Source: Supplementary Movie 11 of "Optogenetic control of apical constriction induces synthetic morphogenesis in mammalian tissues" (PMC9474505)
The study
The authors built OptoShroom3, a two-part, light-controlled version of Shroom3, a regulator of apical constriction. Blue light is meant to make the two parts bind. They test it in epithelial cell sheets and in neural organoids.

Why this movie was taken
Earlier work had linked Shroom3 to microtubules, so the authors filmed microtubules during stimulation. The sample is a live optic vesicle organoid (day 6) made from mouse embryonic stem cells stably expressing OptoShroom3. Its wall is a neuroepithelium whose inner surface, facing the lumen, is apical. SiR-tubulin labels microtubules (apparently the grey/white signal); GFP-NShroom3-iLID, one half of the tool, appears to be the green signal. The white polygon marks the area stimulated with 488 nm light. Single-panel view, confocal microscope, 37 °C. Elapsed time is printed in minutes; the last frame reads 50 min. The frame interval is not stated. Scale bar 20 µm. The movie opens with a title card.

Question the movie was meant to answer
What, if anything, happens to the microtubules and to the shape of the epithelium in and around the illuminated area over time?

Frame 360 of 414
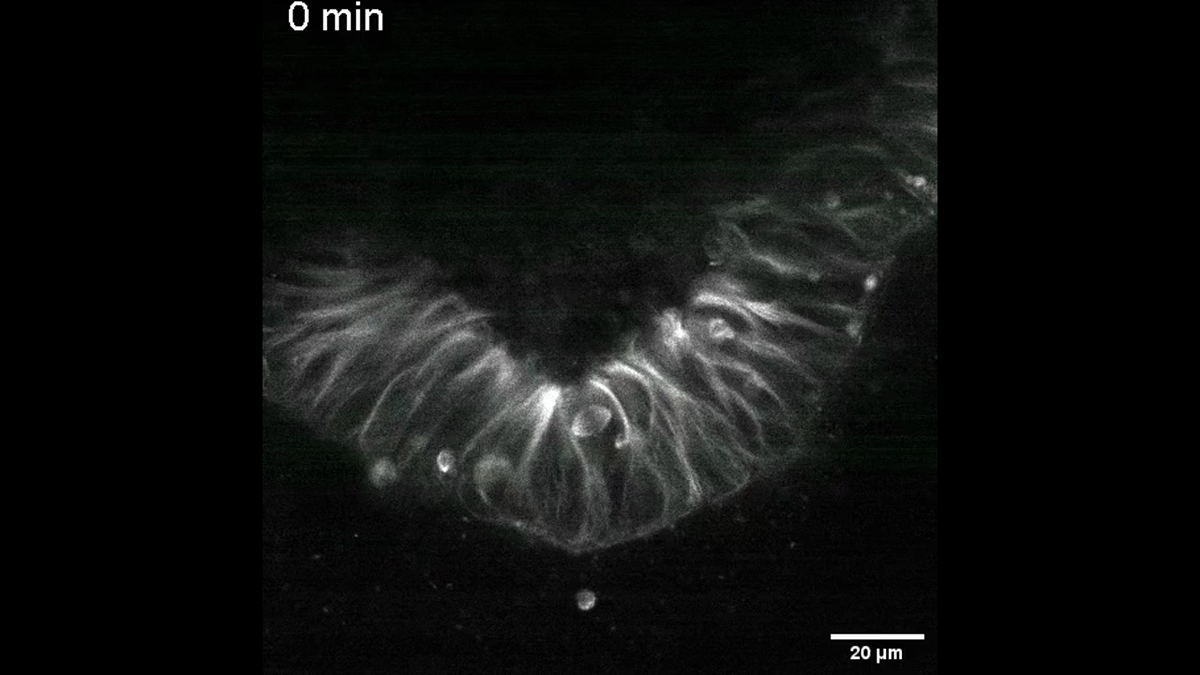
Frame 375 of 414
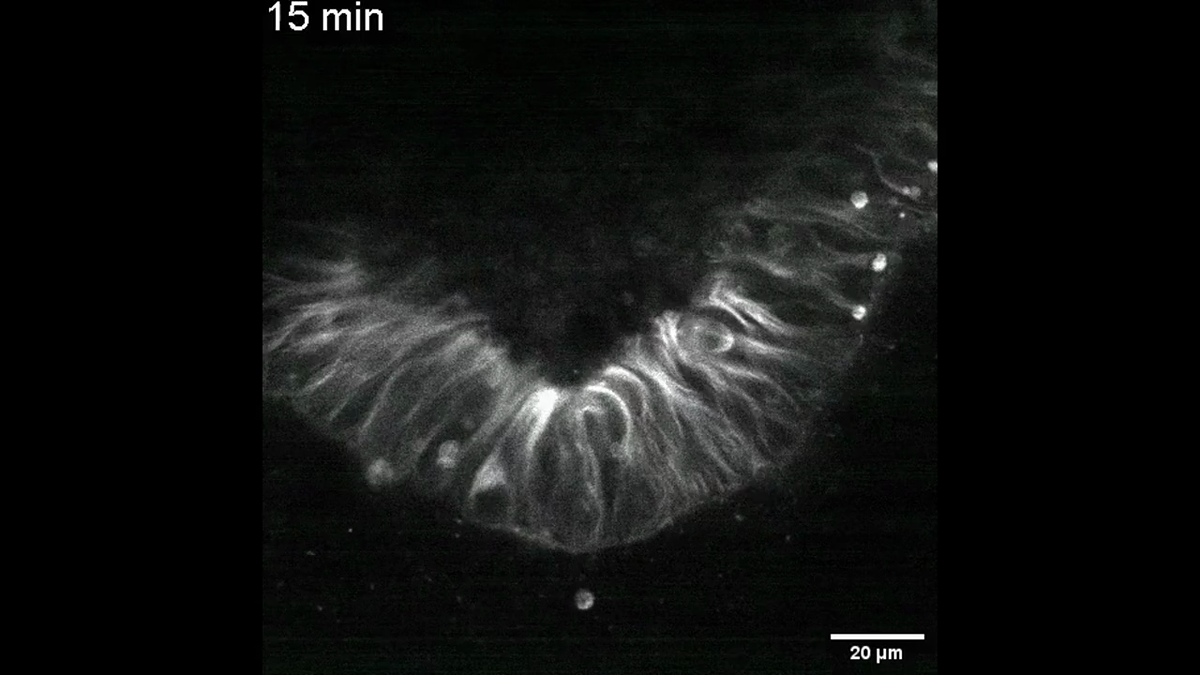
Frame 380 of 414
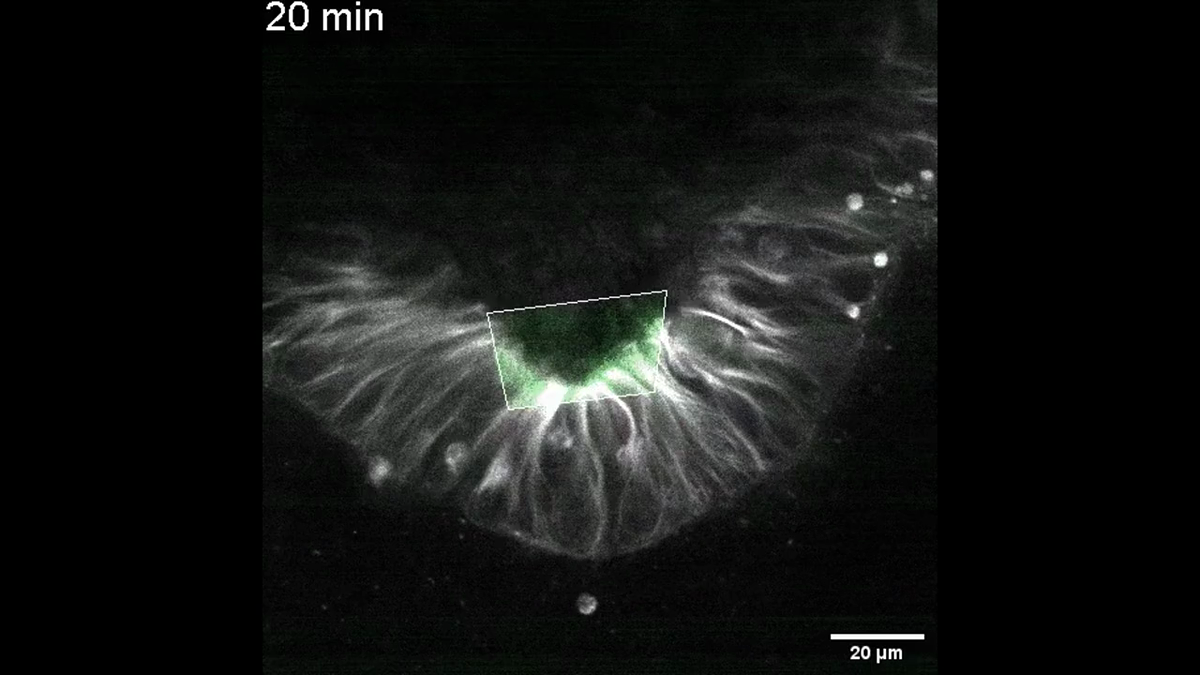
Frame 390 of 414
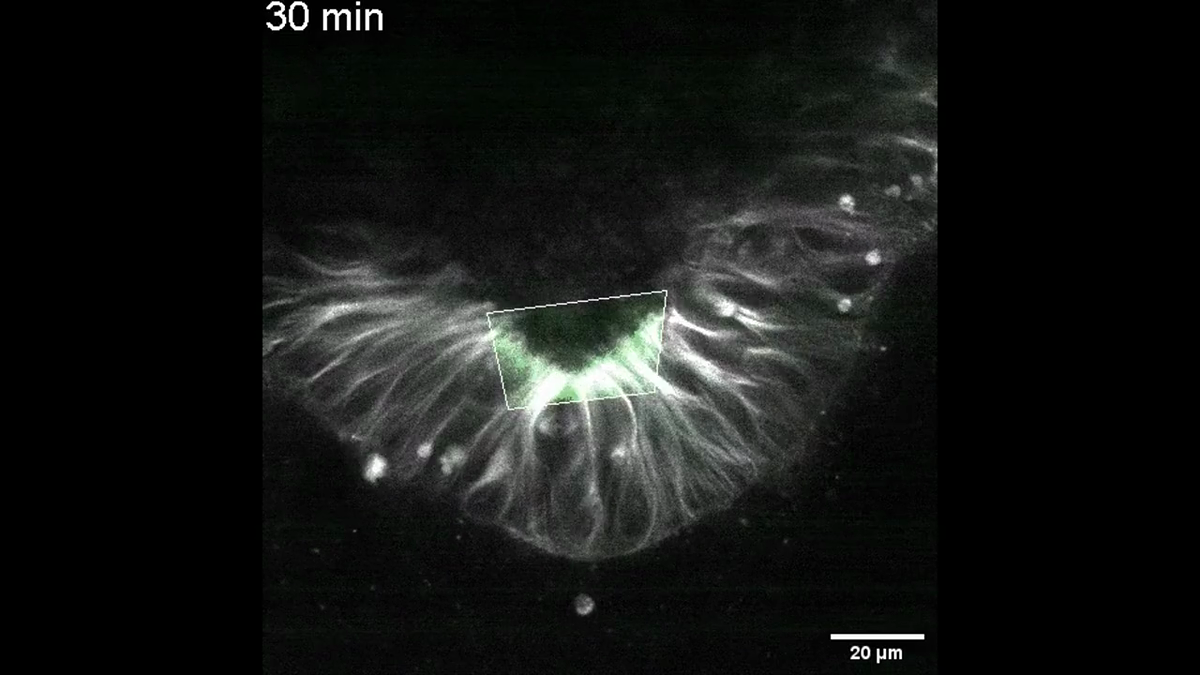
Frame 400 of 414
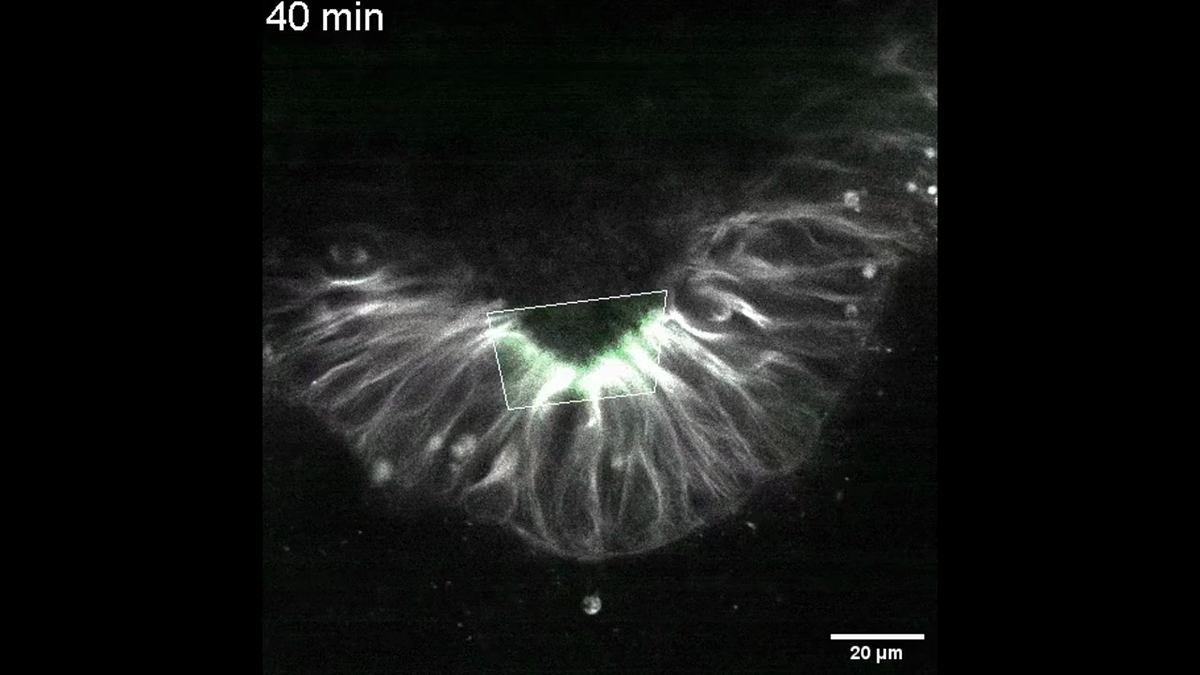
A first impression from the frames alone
Apical tissue outside the lit area shears toward the fold before the lit wall has clearly thickened. At the first lit time point the lumen narrows by about 6 µm. Apical bundles on the flanks shift 2–3 µm foldward while the basal side of the more mobile flank stays put. The lit wall has gained little beyond drift at that time, and most of its apical advance comes from 20 to 30 min. The order suggests that contraction first draws in compliant neighbours through junctions and that cell lengthening follows more slowly. If so, part of the thickening could come from apical tissue being pulled in, not only from lit cells elongating. The shift is unequal between flanks, which might reflect different stiffness or a cell in mitosis. The main rival is a change of section plane when stimulation was set up, because the largest step falls exactly there.

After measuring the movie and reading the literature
Unlit neighbours move in; who moves first unclear
In one mouse organoid, the inner ends of unlit cells beside a lit fold shifted about 1–3.5 µm toward it by the first image marked as lit, but images five minutes apart cannot show whether they moved before the lit wall began to thicken.

Three tests the claim needs cannot be run here: a dark or partner-lacking organoid, a z-stack, and sampling faster than five minutes. The result is therefore about motion, not cause.

The organoid wall folds around a V-shaped lumen and light is confined to the apical tip of the fold. The proposal was that unlit apical tissue shears toward the fold before the lit wall thickens. The movie has eleven images five minutes apart, replayed. After removing a common drift of about 3 px, all nine unlit apical sites measured move foldward between 15 and 20 min, by 0.7–3.5 µm, and eight exceed their own largest earlier step. On the left the basal side stays put (six of six sites). On the right it does not: four of five mid or basal sites move foldward too. The lumen narrows by 6.5–7.8 µm in the three usable rows.

The order is unresolved. One wall column thickens from 35.2 to 37.6 µm in that same step, and the apex rises in all five columns. But the apex had retreated 1.2 µm just before light, so against the 10-min image it has gained only about half a micron, and its larger advance comes from 20 to 30 min. The left flank bundle has made 55% of its net movement in the first step, against about a quarter for the wall. This fits the reader's order without establishing it.

Nor is it plain shear. Motion along the microtubules exceeds motion across them at ten of eleven sites, as expected from extending cells; some left fibres tilt by 8–9°, and right sites keep a small cross-fibre part.

Other movies help in part. In MDCK Movie 4, tissue beside the lit square moves in more than the lit tissue in the first twelve non-zero lit steps and reverses after light-off. In organoid Movie 9 the lit wall bulges fastest in its first moving interval, against slow thickening; its flanks could not be measured.

The paper already reports and plots the pull on neighbours in MDCK, and suggests stray light for constriction in surrounding layers. I found no organoid flank motion described; Movie 11 is used for microtubules. Flies lit to activate Rho1 already show unlit neighbours bending toward a furrow.

A plane or set-up shift remains a serious rival: image match is worst at this step, flank brightness jumps, and the right wall moves as a whole. Preserved basal texture and continued motion argue against it explaining everything. What is left is one organoid's side view of known mechanics, with timing untested.

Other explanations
1. Section-plane or set-up shift as a major contributor: about 30%. For: whole-image match lowest at this step (0.885 against 0.936–0.960); left apical brightness jumps 76→93; flank apical match falls to 0.86 from 0.92–0.94; right wall moves as a whole; only 5 of 11 specks rematched; in Movie 9 the first boxed image precedes the motion, while here motion is already present in it, although this movie used another microscope. Against: basal match in the lit wall undiminished (0.87) and flank basal 0.88; speck amplitude ratio 0.91; motion continues for two more intervals on the left.
2. Stray light constricting the flank cells: about 35% as a contributor (can coexist with the best explanation). The paper finds graded constriction around the lit MDCK area and suggests light diffusion (Fig. 2k).
3. Neighbours truly first, thickening later: about 20%. For: left bundle front-loaded (55% against about 25%); apex gain only about 0.5 µm from 10 min; larger advance at 20→30 min. Against: x=545 gains 2.4 µm in the same step; in Movie 9 (1 organoid) the basal edge under the box moves 6.7, 3.5, 1.9 px per interval from its first moving interval and recoils -5.9, -3.5 px at light-off; MDCK height and apical area change together.
4. Flanks differing in stiffness or by mitosis: about 5%; the asymmetry is small and untested.

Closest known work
Nearest: PMC9474505 (source, opened): same tool, unlit apical neighbours pulled in fastest at onset and reversibly, in flat MDCK seen en face. PMC7717907 (opened): optogenetic Rho1 in Drosophila; non-activated ventral cells bend toward the induced furrow over several rows, while dorsal neighbours stretch. Left as new: only a side view of such motion in a mouse neuroepithelial organoid, in one sample.
Also opened: PMC9081377, constriction with lengthening in fly furrow and a role for outside tissue; PMC11586522, viscous shear can drive cell elongation, model and fly knockdown; PMC9148979, amnioserosa pulls and elongates epidermis. None tests local light in a neuroepithelium.

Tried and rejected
Fixed-threshold wall and lumen edges were unstable as brightness rose; half-maximum and drift-corrected rows replaced them, still failing in 3 of 6 lumen rows and 4 of 5 wall columns. Movie 10 flow: its jump coincides with the display change at 488 on, discarded. Movie 9 flank flow: noisy, apical flanks not measurable. Movie 4: zero steps are repeated display frames, ignored; median motion was subtracted. My first draft said thickening clearly began in the same step and that the basal side was quiet on both flanks; the pre-light apex retreat and the right basal motion do not allow either.

